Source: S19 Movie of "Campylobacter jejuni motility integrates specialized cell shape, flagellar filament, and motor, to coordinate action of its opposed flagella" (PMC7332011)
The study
The authors fluorescently label the flagellar filaments of C. jejuni, a bacterium with one flagellum at each pole, and use video microscopy to study how the two flagella are used in swimming. The natural filament is built from two nearly identical flagellins: FlaB in the part nearest the cell and FlaA in the rest.

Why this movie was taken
It is part of a test of the mechanical properties of filaments made of a single flagellin. The cells here make filaments only of FlaB (FlaB S397C, a cysteine version that binds a maleimide DyLight dye, so filaments appear bright). Flagella are paralysed with 50 µM CCCP and cells have settled on the glass of a flow chamber. Buffer (PBS) is driven through by a syringe pump; the flow speed given is 4.6 mm/s. When flow is on or off, and its direction, are not marked in the frames shown. Single greyscale panel, epi-illumination, 100× objective, 1 frame per second for about 67 s; field 17.9 × 6.9 µm. A companion movie shows all-FlaA filaments.

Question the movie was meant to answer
How do the shape and length of an all-FlaB filament respond to buffer flow, compared with an all-FlaA filament?

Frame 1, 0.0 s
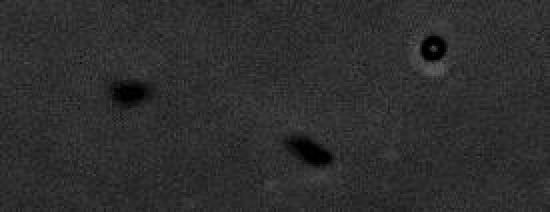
*Campylobacter jejuni* swims with one flagellum at each pole. At each pole, a motor driven by the proton gradient turns a flexible hook and a helical filament about 20 nm thick, built of thousands of flagellin subunits. In swimming cells the trailing filament pushes, while the leading one can wrap around the body and still add thrust, so filaments must be stiff enough to transmit torque yet deformable enough to wrap. The natural filament has FlaB near the cell and FlaA beyond, and the two parts may differ in stiffness. Here every filament is FlaB alone, and CCCP has collapsed the proton gradient, so any bending or stretching should come from buffer drag rather than motor rotation. A compliant helix would lengthen or change its pitch under flow and recoil afterwards; a stiff one would mostly keep its shape.

For now, two short dark bodies, roughly 1–1.5 µm long, are probably cells resting on the glass. The ringed round object could be a coccoid or upright cell, or a particle. No filament can be made out, even in the close-up between the cells. The dark bodies suggest transmitted light without dye excitation, so this does not mean the cells lack flagella. Neither flow nor filament shape can be judged yet.

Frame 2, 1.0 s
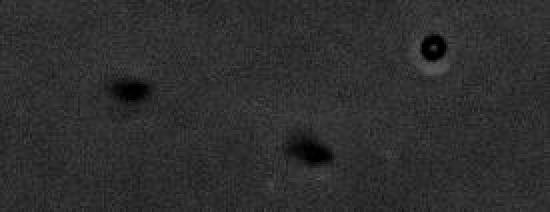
The cells stay on the glass, and the only change is a slight wobble. The lower cell keeps one end almost in place, while its other end looks broader and softer and its long axis lies a little flatter. The second cell also shifts slightly, but the ringed object barely moves, which argues against drift of the whole field. One plausible reading is that each cell is held at part of its surface, leaving a freer end to rock by Brownian motion or weak buffer movement. With motors disabled by CCCP, no flagellar thrust is needed to explain it. The change is small enough that focus or compression could also contribute.

Neither cell is swept away or clearly swung round to a shared direction, so these two frames give no sign of strong flow, though firmly stuck cells might not show it. The FlaB filaments remain invisible, so their stiffness is still untested.

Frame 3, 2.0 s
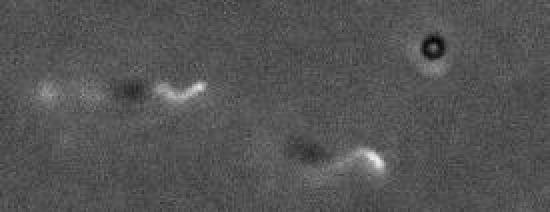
Both resting cells now show FlaB filaments, confirming that the dark bodies are *C. jejuni*. The dye has probably just come under excitation: filaments cannot assemble to this length in a second, and the cell bodies keep their places. Next to the upper cell, one filament makes roughly one complete wave, about 1.4 µm crest to crest and about 1.7 µm end to end. FlaB subunits alone can therefore build a curved, apparently helical filament. The lower cell's filament arches away from the body, faint near the cell and sharp distally, probably because it rises through the focal plane.

Two soft patches beyond the upper cell's opposite pole, about 1.3 µm apart, may be out-of-focus turns of its second flagellum. Filaments on opposite sides of the body are simply what a cell with one flagellum at each pole should show, so they say nothing about flow. A flagellum lifted out of focus is better evidence that the free end is not being held flat in line by a strong current. The ringed object shows no filament. This gives a first shape reference, but no deformation or recoil yet.

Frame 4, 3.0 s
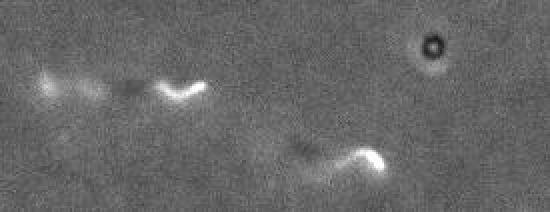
The FlaB filaments hold their shape over this second. Beside the upper cell, the filament keeps its single wave, still about 1.4 µm crest to crest, and its tip stays nearly in place. The lower cell's filament keeps its distal arch. Both look brighter while the cell bodies fade, which fits stronger dye excitation relative to transmitted light rather than added flagellin.

The soft patches beyond the upper cell's other pole are clearer. Their spacing of about 1.3 µm nearly matches the wave of the sharp filament, strengthening the idea that they are successive turns of a second flagellum. The outer patch shifts sideways by roughly 0.2 µm, the inner one by about 0.1 µm and the cell body by less, so the displacement grows with distance from the sharp filament. With motors disabled, Brownian motion or weak buffer movement probably causes this slight swing. No filament lengthens or swings to a common direction, so this is more likely a baseline than a response to strong flow, although surface contact could mask one.

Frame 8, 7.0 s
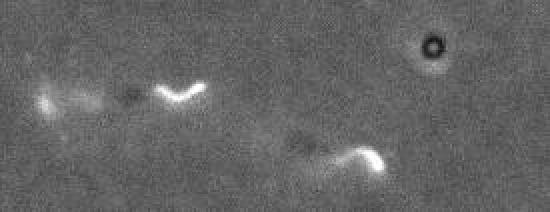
The upper cell and its out-of-focus flagellum are pivoting together around the opposite, sharply focused filament, which is probably held at the glass near its outer end. After a small opposite shift at 4 s, the outer soft patch moves sideways by about 0.8 µm by 7 s. Over the same three seconds the inner patch moves about 0.5 µm and the cell body about 0.3 µm, while the sharp filament's outer end barely moves. The displacement rises almost in proportion to distance from that end, as a nearly rigid chain of filament, body and filament would swing. Little extra bending of the hook or the distal FlaB filament is needed to explain it.

The soft patches stay about 1.3 µm apart, so the FlaB helix shows no clear stretching, although blur would hide a small change. The sharp wave and the lower cell's distal arch also keep their forms. Without a shared swing in the lower filament, Brownian motion or weak buffer movement remains likelier than strong flow, so FlaB stiffness is still untested.

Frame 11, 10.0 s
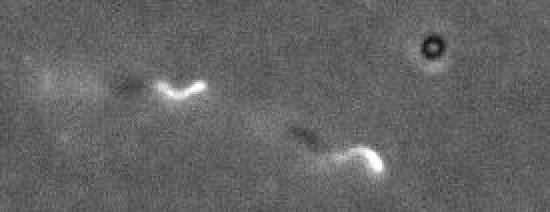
The upper cell's free end is swinging back and forth, as expected of a paralysed cell held at one end, rather than being pushed steadily one way. Its out-of-focus flagellum shows two patches about 1 µm apart across its axis at 8 s, possibly two positions caught in one exposure. The signal merges at 9 s, then by 10 s is dim and back across from its 7 s position. The body follows by about 0.3 µm, and the sharp filament's inner end shifts and blurs while its outer end stays put, strengthening the idea of attachment near that tip. Dimming is probably tilt out of focus or motion blur, since the other filaments remain bright.

The lower cell's body sharpens into a tilted rod at 10 s, probably rocking into focus, while its distal filament keeps its arch. Reversal without shared alignment favours Brownian motion, though fluctuating flow remains possible. The sharp FlaB wave shows no clear lengthening; the blurred one can no longer be measured.

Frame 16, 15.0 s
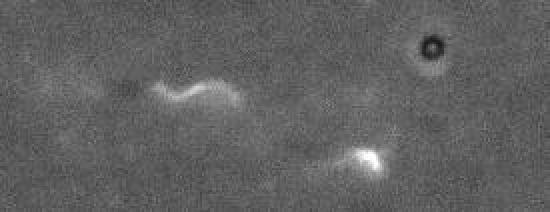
Buffer flow has probably just begun to throw the upper cell over its anchor, in the first abrupt event so far. Through 14 s its FlaB filament keeps its single wave while the opposite flagellum flickers in and out of focus. At 15 s the body and old wave are still in place but the wave is about half as bright, and a second, dimmer arch runs about 1.2 µm past the filament's outer end. A faint signal also appears about 5 µm beyond that end, where nothing stood before. Assembly is far too slow to explain this, and stretching would not leave the first wave unmoved.

The likeliest reading is that one exposure caught the filament on both sides of its held tip, with the faint far signal belonging to the second flagellum as it arrives. The visible length of about 3 µm is then two positions of one filament, not an extension. In the same second the lower filament blurs and compacts, so both cells respond together, as expected of flow rather than Brownian motion.

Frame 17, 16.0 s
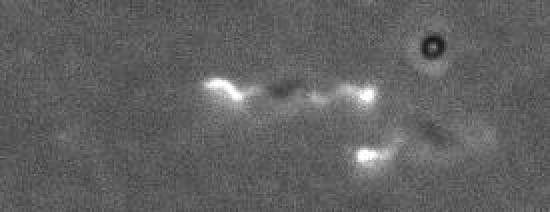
Buffer flow has almost certainly started, and it has thrown both paralysed cells to the other side of their glass-held FlaB filaments. The upper cell's body moves about 5 µm, yet the outer end of its filament stays where the earlier tip was, with body and second flagellum now trailing downstream. The lower cell's body likewise appears beyond its filament, on the same side. Such a shared reversal within a second rules out Brownian rocking as the main cause, while the ringed object stays stuck. The old-side images are gone, as expected if the 15 s frame mixed positions before and after the flip, and the fixed tip supports attachment to the glass there.

Under load, the upper anchored filament spans roughly 1.7 µm, and the trailing one still undulates. Neither is obviously pulled straight, suggesting FlaB resists this drag, with most motion taken up by pivoting at the anchor and perhaps hook bending. Bright, blunt ends and the dim part near the cell probably reflect tilt, so small stretching cannot be excluded.

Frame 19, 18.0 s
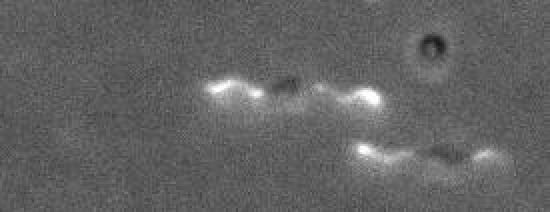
Steady drag now seems to be settling both paralysed cells into line downstream of their anchors. The lower cell completes its alignment: over two seconds its body swings about 0.7 µm sideways and 0.4 µm downstream, while its anchored filament tip barely moves. Its second flagellum sharpens beyond the far pole, probably as the tilted cell levels into focus.

The upper cell's FlaB filaments keep their waves, but crests and troughs on both sides of the body roughly trade places while the anchored tip stays put. This suggests that the chain of filament, body and filament has rolled about its long axis, plausibly because flow along a helix exerts torque; motor rotation is unlikely with CCCP.

The upper anchored filament's span grows only slightly, to about 1.9 µm, and the trailing tip moves about 0.2 µm downstream. The lower anchored filament looks longer and flatter, but levelling could account for that. FlaB therefore resists being pulled straight, though modest elastic extension remains possible until flow stops.

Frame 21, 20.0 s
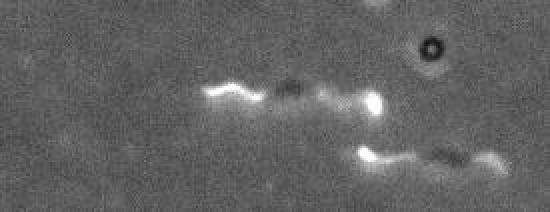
The drag on the paralysed cells is probably still rising slightly while their glass-held FlaB filaments hold. The anchored tips barely move, but between 18 and 20 s the upper body shifts about 0.1 µm further downstream and the lower body about 0.15 µm. Part of the change at 20 s is optical: the stuck ringed object sharpens along with the filaments, so focus has shifted.

The sharper view gives the clearest test under load so far. The upper anchored filament spans about 2 µm, with one crest between two troughs, so FlaB keeps its wave. The wave looks slightly shallower than at 18 s, which together with the downstream creep of the body allows a small elastic stretch, although refocusing could contribute. The crest stays where it was at 18 s, suggesting the earlier roll was a settling movement rather than continuous rotation, although one frame per second could miss whole turns.

The upper cell's trailing filament changes most: its distal arch condenses into a bright spot elongated across the flow, while its downstream edge hardly moves. A turn seen more end-on, through a small roll or refocusing, is likelier than shortening.

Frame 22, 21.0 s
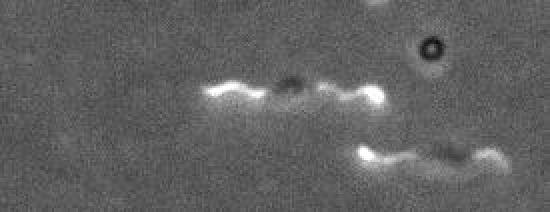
The upper cell's trailing FlaB filament has regained its open wave while probably still under flow, so the compact spot at 20 s was not lasting shortening or collapse. Its distal arch reappears, joined by a trough to the crest nearest the body, and the downstream edge moves only about 0.1 µm, which supports a turn seen briefly end-on, through a small roll or tilt, rather than a change in helical form.

Both cell bodies and their trailing filaments also shift sideways the same way, by roughly 0.1–0.3 µm, while the anchored tips and the stuck ringed object barely move. The paralysed cells are probably pivoting slightly at their anchors as flow fluctuates, although independent wobble could produce a similar match over one second. The upper anchored filament keeps its crest in place and spans about 2.05 µm, slightly more than at 18 s, and its wave has become about a fifth shallower since then. Longer and flatter together are what a FlaB helix stretched a few per cent would show. A roll could mimic part of this, so recoil when flow stops or reverses is the test.

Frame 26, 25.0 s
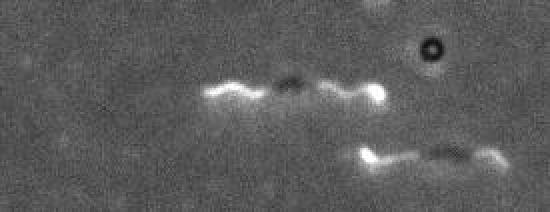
The paralysed cells stay in a force balance: drag, probably from continuing flow, holds them downstream while their glass-held FlaB filaments carry the load. Both bodies and the outermost filament ends stay within about 0.1 µm for four seconds, whereas before the flip the upper cell's free end wandered by up to 0.8 µm. That suppressed wobble is the best sign here that flow is still on.

FlaB shows no creep under this sustained load. The upper anchored filament keeps its single crest and a span of about 2 µm, and the trailing crests remain about 1.5–1.6 µm apart. At 25 s the lower cell's trailing arch straightens slightly on its downstream side, while its anchored end bends more sharply and its body looks crisper. A small roll or refocusing fits better than deformation, because the overall length does not change. Any quick elastic stretch at flow onset would already be complete, so recoil remains the missing test.

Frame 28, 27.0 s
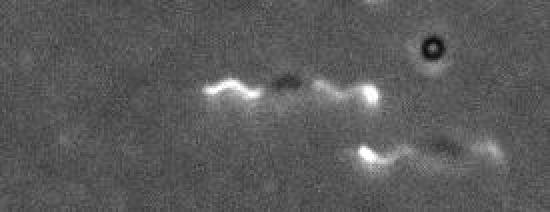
Drag on the paralysed cells is probably easing, and the upper cell's anchored FlaB filament recoils like a weakly stretched spring. Over two seconds the upper body creeps back upstream by about 0.1 µm and the end of its second flagellum by about 0.2 µm, while the anchored tip and stuck ringed object hardly move. The anchored filament accounts for the body's retreat: its span falls from about 2.05 to 1.9 µm, or about 7%, as its wave deepens by roughly a quarter and stays sharp. A helix of fixed contour length should do both together, which favours recoil over tilt. The trailing filament keeps its crest spacing, as expected because that filament bears only its own drag, whereas the anchored one bears the whole chain's; its free end becomes more compact, perhaps through a slight roll.

The lower cell also retreats, by about 0.2 µm. By 27 s its anchored filament bends more and its body and trailing flagellum blur, probably as the less-loaded cell tilts away from focus, so its shortening is less certain. FlaB therefore probably stretches by several per cent under this flow, though a roll could still contribute.

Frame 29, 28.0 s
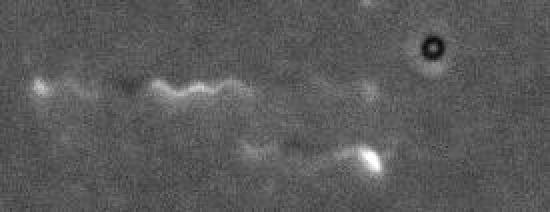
The buffer flow has almost certainly reversed, swinging both paralysed cells back past their anchors. Each body moves about 5 µm to the side it occupied before 16 s, while the anchored FlaB filament ends and the stuck ringed object stay nearly in place. Elastic recoil could not carry a cell past its own anchor, and Brownian motion would not flip both together. The slackening at 27 s was therefore probably the run-up to this reversal.

The upper cell's trailing flagellum appears faintly at both its old and new positions, so the exposure probably spans the flip. Its continuous 3.4 µm wave is then most likely the anchored filament recorded on both sides of the anchor, as at 15 s, and says nothing about stretch. The new-side portion still curves, so FlaB was not left straight. The lower anchored filament bends sharply near its bright outer end, probably taking up part of the turn there.

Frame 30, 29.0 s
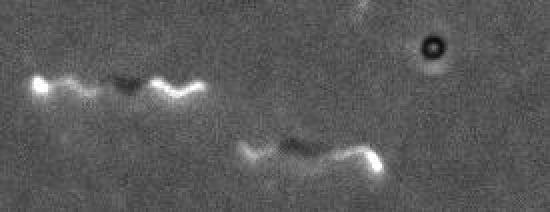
The paralysed cells have completed their reversal and now lie along the new downstream direction, probably with drag again balanced by their glass-held FlaB filaments. The upper cell's extra wave beyond its anchor and the faint old-side image of its second flagellum are gone. The anchored filament brightens while body and free end hold their places, confirming that the 28 s frame mixed positions before and after the flip.

That filament has its initial wave again, with crests about 1.4 µm apart, so FlaB survived two full reversals without a lasting change in helical form. Its span of about 1.85 µm is shorter than the 2.05 µm reached under the earlier sustained flow, and its wave is deeper, as expected if the new flow has not yet loaded it fully. It is slightly longer than the 1.7 µm seen before flow, but the part near the cell was then dim and probably tilted out of focus, so that difference is not safe evidence of stretch.

The lower cell's anchored filament still bends sharply near its held end, but it is more drawn out there, and its trailing flagellum sharpens, probably as the cell settles after the turn.

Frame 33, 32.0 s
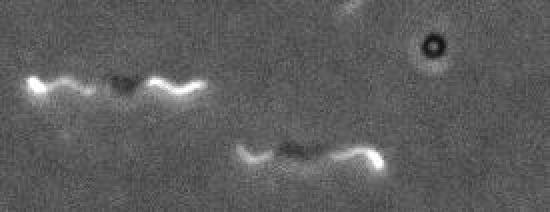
The new flow probably builds or settles over these three seconds, drawing both paralysed cells slightly further downstream while their FlaB filament anchors hold. The upper cell's body and trailing flagellum move gradually by about 0.1–0.2 µm, and the lower body also shifts downstream. A faint filament-like object at the field edge, possibly part of another cell, leans the same way. The stuck ringed object barely moves, so shared drag is likelier than stage drift.

The upper anchored filament grows from about 1.85 to 1.95 µm as its trough becomes slightly shallower, the opposite of the slackening at 27 s. This again points to a stretch of several per cent as load builds. The change is near the resolution limit, and roll could contribute. FlaB keeps its wave without being pulled straight. The lower cell's trailing flagellum sharpens with the same curve, probably as it levels into focus.

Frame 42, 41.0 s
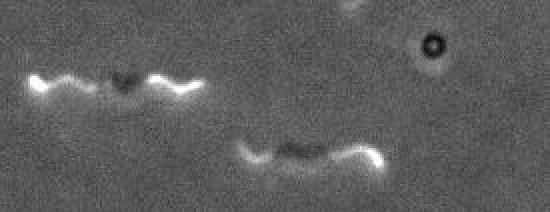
The paralysed cells have spent most of these nine seconds in a steady balance between drag and their glass-held FlaB filaments, with a slight slackening towards the end. The upper cell's trailing flagellum drifts a few hundredths of a micrometre further downstream until 35–36 s, then moves back about 0.1 µm by 41 s. The lower cell's trailing flagellum retreats by a similar amount while the stuck ringed object stays put, so easing flow is plausible, although the shift is near the resolution limit.

FlaB again shows no progressive creep. The upper anchored filament keeps its single wave; by 41 s its trough looks slightly sharper and its span about 0.1 µm shorter, as at 27 s, which weakly supports small elastic recoil but could reflect roll. The trailing filament keeps its form while its position changes. The lower cell's body stands out as a longer rod from 35 s, probably because it has levelled or rolled, and its anchored filament still bends strongly near the held end.

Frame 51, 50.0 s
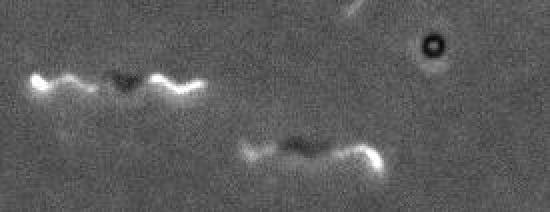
Drag on both paralysed cells probably keeps easing until about 47 s, and the upper anchored FlaB filament completes a small recoil. The upper cell's trailing flagellum creeps about 0.05 µm further upstream and the lower body about 0.15 µm, while the anchored ends and the stuck ringed object stay in place. The upper anchored filament shortens to just under 1.9 µm as its wave deepens a little, then stops changing from about 45 s. Since 35 s it has lost about 5–6% of its span and returned to its length just after the reversal, with its outer end fixed and its inner end drawing back. That favours elastic recoil, though a small roll cannot be excluded.

The lower cell's trailing flagellum keeps a sharp single curve until 44 s, then gradually dims and becomes a softer, shallow V by 50 s. Its body moves sideways by about 0.15 µm and begins to jitter more, as a less tightly drawn cell would when its free end rocks or rolls. The anchored filament keeps its steep bend near the held end. The object at the field edge sharpens into a slanted filament, probably by tilting or swinging into focus, since the ringed object hardly changes.

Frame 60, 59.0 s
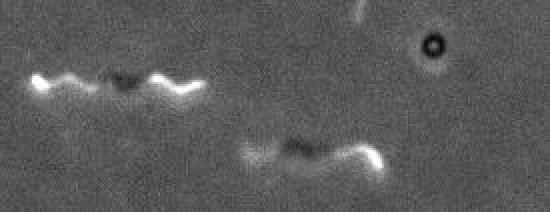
The lower cell's free end is rocking again, a sign that drag on both cells has probably become weak. Its body now jumps sideways by nearly 0.1 µm from one second to the next, several times more than while the cells were tightly aligned, and its trailing flagellum flickers between a soft V and a diffuse patch, blurred at 59 s. Bleaching is unlikely because the other filaments stay bright, and the ringed object argues against a focus shift. The anchored filament keeps its bend.

The upper cell's FlaB filaments do not change: both waves hold still and the anchored span stays just under 1.9 µm, so the recoil that ended near 45 s has gone no further. Its free end still does not wander as it did before flow, so residual flow or new contact with the glass may be holding it.

The filament at the field edge gradually swings from slanted to nearly straight across the flow, its visible end moving about 0.2–0.3 µm upstream. This reverses its earlier downstream lean, which fits easing drag, although local tethering or roll could explain it.

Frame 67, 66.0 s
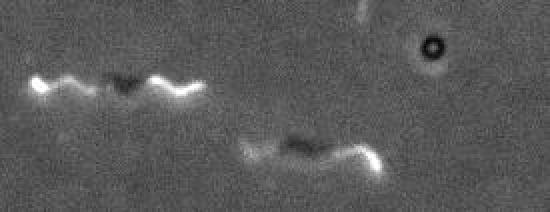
The paralysed cells keep their positions over these last seven seconds, held downstream of their anchored FlaB filaments by glass contact, weak flow or both. The upper cell's two waves hold their form and its anchored filament still spans just under 1.9 µm. The lower cell's anchored filament keeps its steep bend, while its body jitters by about 0.1 µm and its trailing flagellum flickers between a soft V and a blur, as a loosely held end rocking through focus would. The filament at the field edge wavers around its nearly upright position without swinging further. Renewed rocking and the lost downstream lean both suggest that little drag remains.

Across the movie, FlaB kept its helical wave through two reversals and sustained load, with no creep or visible unwinding. The upper anchored filament grew longer and shallower under each flow and recoiled by about 5–7% when drag eased at 27 s and again between 36 and 45 s. FlaB thus behaves as a fairly stiff, elastic helix here, though flow is unmarked and roll may add to the change; whether FlaA is softer depends on the companion movie.

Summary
*C. jejuni* carries a helical filament at each pole, joined to its motor by a flexible hook. Here CCCP disables the motors, and filaments are FlaB alone, so outside forces should cause any deformation. From 2 s two cells show filaments, each cell apparently held to the glass near the outer end of one filament. Until 14 s the cells' free ends rock irregularly, as expected from Brownian motion or weak flow. Between 15 and 16 s both bodies swing about 5 µm to the other side of their anchors, almost certainly driven by flow. By 18 s the upper anchored filament rolls about a third of a turn into the phase an in-plane half-turn would give. The cells stay aligned, slacken at 26–27 s and swing back at 28 s, implying reversal. They are drawn downstream until about 35 s, then both retreat slightly until about 47 s. From then the lower cell rocks again, so flow had probably become weak. The anchored filaments keep their waves throughout.

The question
FlaB behaves as a fairly stiff, elastic helix at this flow. The upper anchored filament spans about 2.05 µm at 21–25 s and 1.9 µm at 27 s, then about 1.85 µm at 29 s, nearly 2 µm at 34–36 s and just under 1.9 µm from 45 s. Its wave is shallower whenever it is longer, as in a stretched helix, so stretch is about 5–7% between slack and loaded states. Before flow it spans about 1.7 µm, but the part near the cell is then dim and probably tilted, so the true stretch may be larger; the movie legends give about 10% for FlaB and up to 30% for FlaA. In the companion movie, the all-FlaA wave flattens into a nearly straight arc under flow and regains its wave as flow slackens, which FlaB never does here. The 15 and 28 s "extensions" mix two positions. Flow is unmarked, roll may contribute, and only one FlaB filament is well measured.

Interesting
1. Both cells stay attached near a filament's outer end through two reversals. The distal filament or its cap may be especially sticky, or the dye chemistry may cause it. The attachment is fairly certain, its cause unknown. Test cap and glycosylation mutants, other dyes and coated glass.

2. Each reversal finishes within about a second while the helix keeps its form, so the turning is probably concentrated at the contact, with the hook perhaps helping. The lower filament bends sharply near its held end in both directions, which could be local flexing or a fixed helical turn. Confidence is moderate. High-speed imaging with hook-stiffness mutants would separate these.

3. The upper cell's two filaments are similarly short, about 2 µm and little more than one turn, while the lower trailing one looks shorter. FlaB supply might limit growth, or shear might break filaments; defocus could hide length. Confidence is low. Measure lengths by electron microscopy, with FlaB expression varied and before and after flow.

